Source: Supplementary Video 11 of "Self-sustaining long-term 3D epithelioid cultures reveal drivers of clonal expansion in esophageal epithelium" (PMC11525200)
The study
The authors grow sheets of mouse esophageal epithelium on permeable membrane inserts ("epithelioids"), keep them for months without passaging, and follow how labelled cells and their descendants behave.

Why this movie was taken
It is one of several example movies from the lineage tracing. Epithelioids from Rosa26 confetti/confetti mice were treated in culture with adenovirus carrying Cre recombinase, which switches on a heritable, multicolour fluorescent label. A patch of one colour, called a single-colour area (SCA), comes from one labelled cell or from neighbouring cells of the same colour. Green and red/orange are confetti label colours; the paper does not say which fluorescent protein each one is. One region of one culture is shown in a single panel, imaged repeatedly with an Incucyte system (×4 objective, whole wells imaged weekly). There are 4 frames; the printed labels run from 4 to 8 weeks, though whether they count from labelling or from the start of imaging is unclear. Scale bar 1 mm. The followed SCA is not marked in the frames shown.

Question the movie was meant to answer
Does the area covered by a single-colour patch change over weeks in culture, and if so how?

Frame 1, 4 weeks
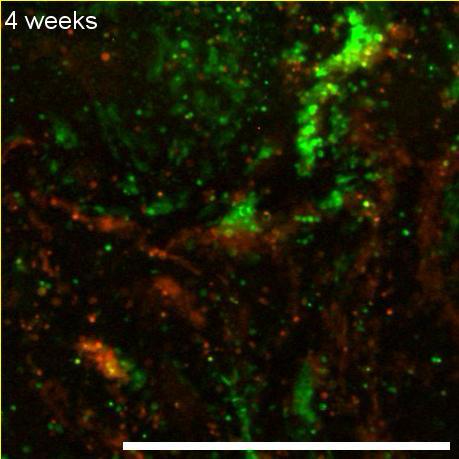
The culture is a stratified esophageal epithelium. In this tissue, known from other work, basal progenitors divide on average every 2.4 days, and their progeny either stay as progenitors or differentiate, leave the basal layer, move up and are shed (PMC7080751). In homeostasis, losses balance divisions, so one progenitor lineage can expand only as neighbouring lineages shrink or disappear. Cre switches on a permanent confetti label that all descendants inherit. In a companion culture of the study, an image labelled 0 weeks shows labelled cells packed densely across the sheet, so a 4-week patch here may well combine neighbouring lineages of one label. Following a single-colour area over weeks therefore tests whether its lineages hold, gain or lose ground.

At 4 weeks the sheet is a mosaic of many small, uneven territories. The largest bright one, in one confetti label, is a broken band roughly half a millimetre long and about 0.1 mm wide, probably containing many cells. A smaller first-label patch, also about 0.1 mm across, lies at the centre against second-label cells. The second label forms elongated, mostly dimmer streaks. Some patches of the two labels abut or overlap, so neighbouring lineages may be intermingled or stacked in different layers. Numerous isolated dots could be single labelled cells, differentiated cells near shedding, or debris. Dark regions are not empty: they probably hold unlabelled cells or cells with labels not displayed. One frame cannot show whether any patch came from one cell, or is growing.

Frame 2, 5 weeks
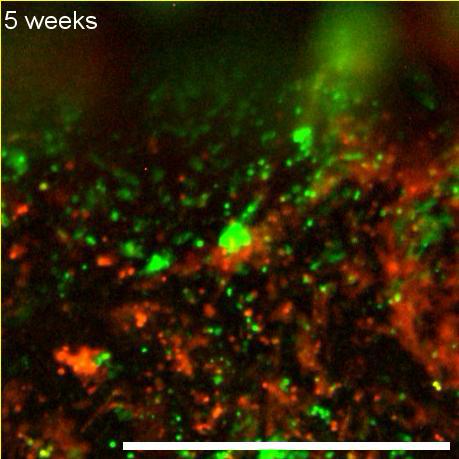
The labelled lineages persist through a week of probable cell turnover, but they do not all change alike. Near the centre, a patch of the first label still sits against second-label cells. Its body is rounder but still only about 0.1 mm across, with a short row of first-label cells leading from it toward the former band, so its lineages have held their ground rather than clearly spread. It is brighter, but so is the whole image, so brightness alone does not report more labelled cells. Toward the lower left, a second-label patch also persists beside a small first-label group, with a changed outline and similar extent. Retained neighbours suggest that these are the same lineages, with cells probably replaced and rearranged locally.

The lower arm of the large first-label band is reduced to a small cluster, perhaps because cells differentiated and were shed. Its upper part is out of focus, so the band's loss or growth cannot be judged. Second-label territory looks broader and brighter along the right side, which could reflect expansion, but focus and exposure changes could reveal previously dim cells.

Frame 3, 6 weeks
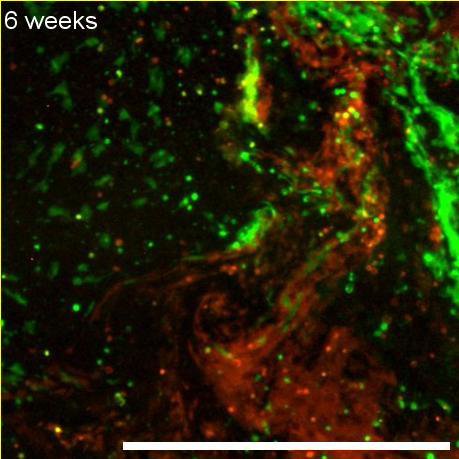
The labelled territories have been rearranged on a tissue scale within a week, too extensively for local division and loss to be the whole explanation. The left side, which held patches of both labels, is now mostly dark, with separate first-label cells spread through it. An unlabelled population, or one with undisplayed labels, has probably taken that ground. To its right, first-label cells form long bands along the margin, one about 0.65 mm long within view, where second-label cells lay before. Second-label cells occupy a broad area at lower centre, roughly half a millimetre across, which draws out into curved streams and a swirl. Such aligned, curling strands suggest that cells were carried sideways together, perhaps pushed and sheared by neighbouring domains that grew, or by sliding of loosened upper layers. A shift in focal plane or field could also contribute.

The first-label patch near the centre may persist at the edge of the dark domain as an elongated patch, nearly 0.2 mm by 0.07 mm, with second-label strands beneath it. Its area is then still about 0.01 mm² or less, so it has been stretched rather than enlarged. A second elongated patch above it, almost 0.3 mm long, carries both labels and could be the displaced upper band, but the match is weak. The second-label patch at lower left is no longer recognisable. Few patches can therefore be matched, and the larger areas cannot be read as growth of single lineages.

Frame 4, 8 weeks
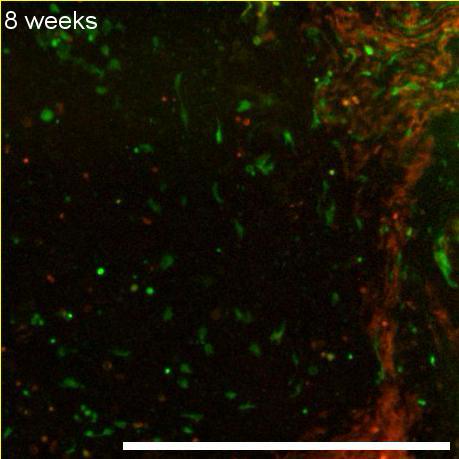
Labelled lineages have lost most of their territory across the middle of the culture during this unsampled two-week gap. The central first-label patch and the curling second-label streams are gone, and the first-label bands at right are reduced to one main patch about 0.15 mm long at the edge of view. Second-label cells remain as a narrow strip over most of the field's height, joining wavy, intermixed strands at upper right.

The dark domain that held the left side now reaches this strip, so its edge against second-label territory lies about half a millimetre farther right through the middle and lower field. Its separate first-label cells extend with it. This fits an expanding population, unlabelled or with undisplayed labels, that pushes labelled neighbours aside, squeezes them into strands at its border and replaces those within. In other recordings of the study, dark domains containing separate labelled cells are likewise bordered by squeezed, two-label strands. The strip may therefore be the earlier second-label stream, moved and narrowed rather than simply lost. Shedding of upper layers or a field shift could look similar, and this movie cannot separate them.

The separate first-label cells remain single or in small groups, so no expanding clone is evident among them. Their identity, basal or differentiated, is unresolved. The displayed label covers less area here, but without a traceable patch this cannot measure one lineage's fate.

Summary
In stratified esophageal epithelium, as known from other work, basal progenitors divide while differentiating progeny rise and are shed (PMC7080751). Inherited confetti labels therefore report which lineages keep territory. At 4 weeks the culture was a mosaic of small territories, including a first-label band about half a millimetre long. At 5 weeks a central first-label patch still bordered second-label cells, its body about 0.1 mm across. The lower arm of the large band had dwindled, and defocus hid its upper part. By 6 weeks the left side was mostly dark with separate first-label cells, and the remaining territories had been drawn into long bands, streams and a swirl. A central patch, perhaps the same one, was now stretched to almost 0.2 mm at the edge of the dark domain. By 8 weeks the dark domain reached about half a millimetre farther right. The patch and streams had gone from the centre, leaving separate cells there and a narrow labelled strip at right. The simplest reading is that a population without displayed label expanded and displaced or replaced its labelled neighbours. Layer shedding or a field shift could also contribute.

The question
Partly. The best candidate is the central first-label patch, which stays near the middle of the field at 4, 5 and 6 weeks and is probably the followed area, although it is not marked. It covered roughly 0.01 mm² in all three weeks, without clear growth: first irregular, then rounder, then long and narrow. By 8 weeks it was gone from its place. If these are the same lineages, they held their area and then lost it within two weeks. A small first-label cluster somewhat above the old site at 8 weeks could be a displaced remnant, which would mean shrinkage rather than complete loss. The 4- and 5-week frames give the firmest match. Tissue rearrangement at 6 weeks and the two-week gap prevent a firm conclusion, and no sustained expansion is traceable. In another region of the study, imaged at the same weeks and described by the authors as shrinking, a central patch likewise shrank by 6 weeks and was not recognisable at 8 weeks.

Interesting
1. Both labels coincide within parts of some patches, notably the upper band at 4 weeks and an elongated patch at 6 weeks. Because the mice carry two confetti alleles, some lineages may express two labels, as blood progenitors from homozygous confetti mice do (PMC6900974); stacked or intermingled cells would look similar. Confidence is low. High-resolution confocal sections would distinguish these.

2. Labelled cells form aligned streams and a swirl at 6 weeks, and wavy strands at 8 weeks. Other cultures of the study show similar swirls, and strands squeezed between broad domains, so pressure from expanding neighbours is a likely source of the shear. Collective migration or sliding of differentiated layers could also contribute. Confidence is high for the pattern, low for the cause. Hourly imaging with basal and suprabasal markers could test this.

3. Separate, often spindle-shaped first-label cells occupy the left at 6 weeks and extend across the centre at 8 weeks, where broad patches have disappeared. Other cultures of the study contain many separate, elongated cells of both labels, so these are probably epithelial cells dispersed among unlabelled neighbours; stromal cells remain possible. Confidence is moderate for the changed distribution, low for identity. Staining for keratin 14, vimentin and PDGFRα, with confocal depth, would help identify them.

